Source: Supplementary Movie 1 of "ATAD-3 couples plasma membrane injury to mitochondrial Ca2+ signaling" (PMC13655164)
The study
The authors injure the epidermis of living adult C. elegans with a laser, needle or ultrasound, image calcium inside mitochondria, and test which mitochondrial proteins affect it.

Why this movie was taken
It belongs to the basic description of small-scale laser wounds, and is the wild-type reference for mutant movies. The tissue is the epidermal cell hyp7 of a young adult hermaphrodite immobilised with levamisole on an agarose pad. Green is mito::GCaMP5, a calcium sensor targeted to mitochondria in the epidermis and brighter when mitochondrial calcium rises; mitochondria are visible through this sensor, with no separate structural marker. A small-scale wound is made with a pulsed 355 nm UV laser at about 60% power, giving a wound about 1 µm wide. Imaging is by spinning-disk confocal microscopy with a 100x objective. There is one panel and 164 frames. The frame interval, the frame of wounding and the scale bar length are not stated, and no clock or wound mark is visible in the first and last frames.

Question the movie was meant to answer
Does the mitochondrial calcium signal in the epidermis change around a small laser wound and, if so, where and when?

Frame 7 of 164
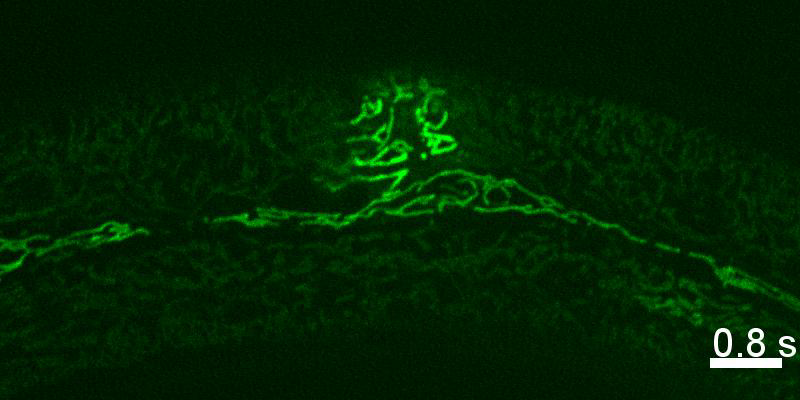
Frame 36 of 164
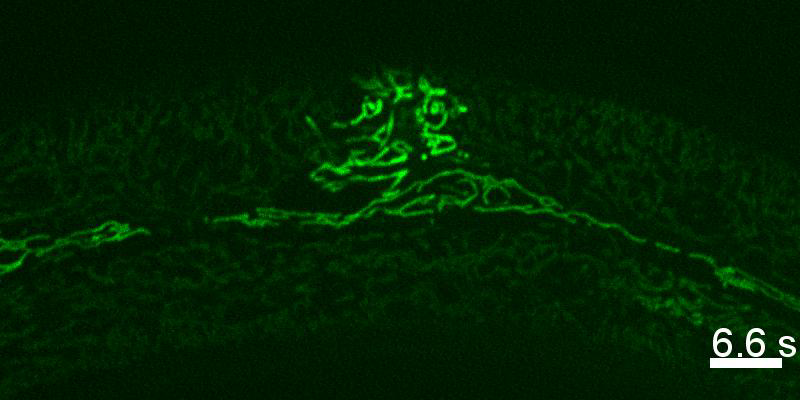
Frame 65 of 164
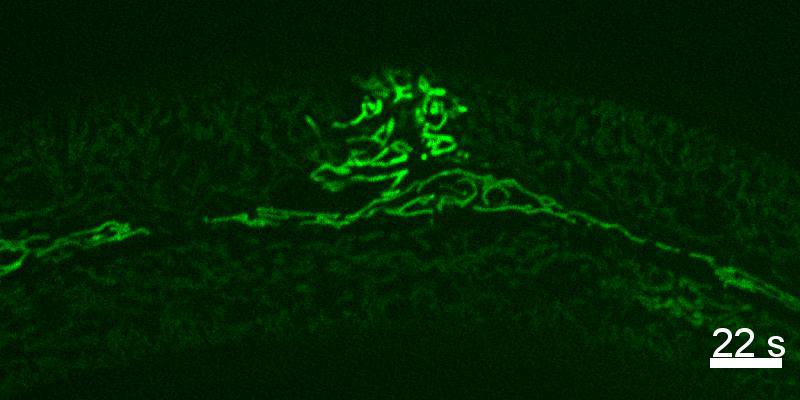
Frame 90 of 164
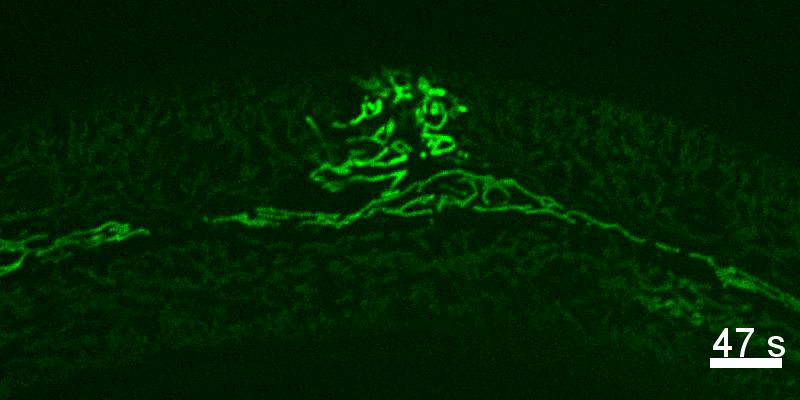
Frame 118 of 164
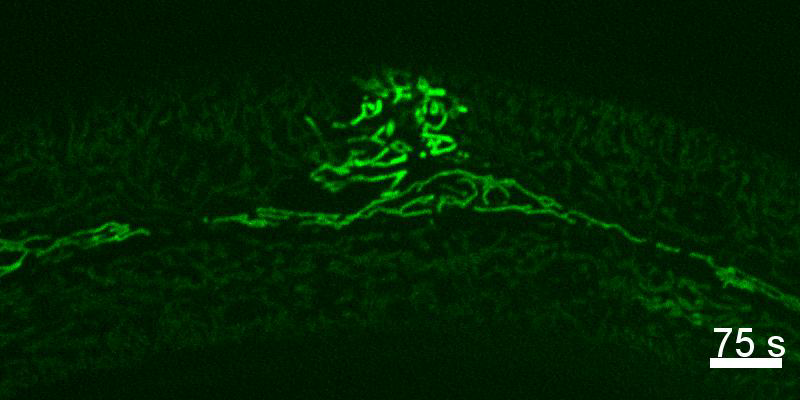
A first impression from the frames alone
The haze is brief but the mitochondrial signal stays high, as if matrix calcium is latched after the cytosolic signal falls. Seen: the diffuse haze peaks at about 1.5 s and has largely faded by 6.6 s, while threads stay bright to 120 s with no clear loss relative to the seam. Established: earlier work on this epidermis found cytosolic calcium raised for much longer after wounding, and many cells clear a brief matrix load in seconds to tens of seconds. Inference: if the haze reports cytosol, the matrix is holding calcium through weak efflux or strong buffering rather than following the cytosol. Sensor saturation, matrix pH or a low residual cytosolic rise could also explain it.

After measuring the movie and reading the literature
Mitochondria stay calcium-bright after cell glow fades
In the one normal worm filmed after a pinprick laser wound, a faint glow around the wound mostly fades within about ten seconds, while the mitochondria that lit up in the first two seconds stay about equally bright for two minutes.

The decisive tests are missing: no movie carries a cytosolic sensor, a low-affinity matrix sensor or a pH sensor, and there is one wild-type small-wound movie. What follows is a firm observation with an untested cause.

A small laser wound in the worm's skin produces a diffuse haze and bright mitochondrial threads. The first reader saw the haze fade while the threads stayed bright, and suggested that mitochondria hold calcium after the cytosol recovers.

The observation is real in that movie (1 of 1). The haze appears at 0.2 s, peaks at 1.0-1.4 s and falls to 28% by 6 s, with about 14% left later in one measure and none in another. Near the wound centre half remains at 6 s. Threads load almost entirely by 1.2 s and bright area stops growing at about 2 s. Their haze-corrected, seam-normalised rise is 6.07 at 2-3 s and 6.02 at 90-121 s; an added 5-minute decay would have left 0.71. Without corrections the rise falls 13% from its peak. Nine of ten bright patches are stable once haze is allowed for; one small patch fades.

The mcu-1 mutant (1 of 1) gains no lasting threads yet shows a similar haze, peaking at 1.0-1.8 s and gone by about 10 s. The haze is therefore not blur from lasting bright threads. I infer that some sensor lies in the cytosol; spilled sensor or a brief structured signal at the wound remains possible. The authors told referees that no cytosolic signal is detectable. Supplementary Fig 1b shows an early mcu-1 signal that is gone by 30 s. Wild type there falls by about 39% between 5 and 120 s; subtracting mcu-1, by eye, leaves a nearly flat part.

The interpretation is partly supported. In this animal the matrix signal probably outlasts the bulk cytosolic pulse (75%). Slow efflux or buffering is only one cause among several: sensor ceiling, matrix pH and residual cytosolic calcium also fit. The pattern should not be extended to large wounds: there the haze can persist (MOESM5, to 100 s) and early-bright pixels dim, although movement confounds this.

The sustained signal is already plotted in the source paper. Mitochondrial signals far outlasting cytosolic ones are known in mouse cortical neurons. A review of this epidermis says wound calcium lasts at least an hour, so the seconds-long haze after a tiny wound is the less expected part. What remains new is the comparison within one movie, a new case of a familiar behaviour. A practical caution follows: early regional dF/F0 may mix haze with matrix uptake.

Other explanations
1. Out-of-focus light from loaded mitochondria: about 3% as main source; haze falls while threads stay bright, and occurs without lasting threads in mcu-1.
2. Sensor spilled from burst mitochondria: about 12%. For: centre-weighted haze, some mitochondria are destroyed in large wounds. Against: in mcu-1 the haze summed over r<80 px falls to 0.14 of peak by 8 s without a late outer ring; in MOESM5 the front runs far along the cell in about 1 s, fast for protein diffusion (inference). Loss through the wound or out of plane was not tested.
3. Autofluorescence: about 5%; haze spreads over about 1 s. No unlabelled animal was available.
4. Sensor ceiling hiding a fall in matrix calcium: about 35%, not excluded. A flat plateau is what a ceiling gives; only display clipping is ruled out. Weakly against: the same sensor averages dF/F0 about 9 in large wounds, but regions and offsets differ.
5. Residual or micro-domain cytosolic calcium balancing efflux: about 20%; wound calcium is reported to last at least 1 h in this tissue.
6. Matrix pH or structural change: about 15%; no pH or potential data for small wounds; in large wounds TMRM falls.
Rivals 4-6 compete with the latch; 1-3 with the cytosolic reading of the haze.

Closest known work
Nearest in setting: PMC13655164 (source, opened): same tissue, sensor and wound; plots the sustained matrix signal, without comparison to a cytosolic time course.
Nearest in principle: PMC6872662 (opened): mouse cortical neurons in vivo; mitochondrial transients last more than tenfold longer than cytosolic ones, over 75% lasting 60 s or longer; plateaus discussed as influx equal to efflux or both shut off. Different cell and stimulus, and separate cytosolic and matrix signals were measured.
PMC7855202 (opened): laser or needle wounds raise calcium in this epidermis for at least 1 h; here a ~1 um wound gives a haze lasting seconds.
PMC7044169 and PMC9712903 (opened): wound calcium, MCU-1, fragmentation; no such comparison in the passages read.
PMC8090859: not opened.
Xu and Chisholm 2014 (Dev Cell): the identifier tried could not be opened; it may already show this.
LEFT AS NEW: only the within-movie comparison of a seconds-long haze with a two-minute thread signal, and the same haze in mcu-1.

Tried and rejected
Thread mask from late frames: rejected because it selects retained threads; replaced by a peak mask. Raw sag and jump at frame 53: shared by the seam, so an imaging-rate effect. Unregistered mcu-1 contrast suggested vanishing mitochondria; the tissue drifts up to about 15 px, and after registration contrast beyond 20 px largely persists to 58-88 s, while within 20 px it ends near half of baseline, as does the distant control at 100-200 px; the last frame is unreliable. Large-wound files as a retention test: the decline counts against generalising, but movement, fragmentation and clipping prevent reading it as calcium loss. Haze under the threads cannot be measured and was assumed equal to haze beside them. Separating efflux, pH and saturation: not possible.

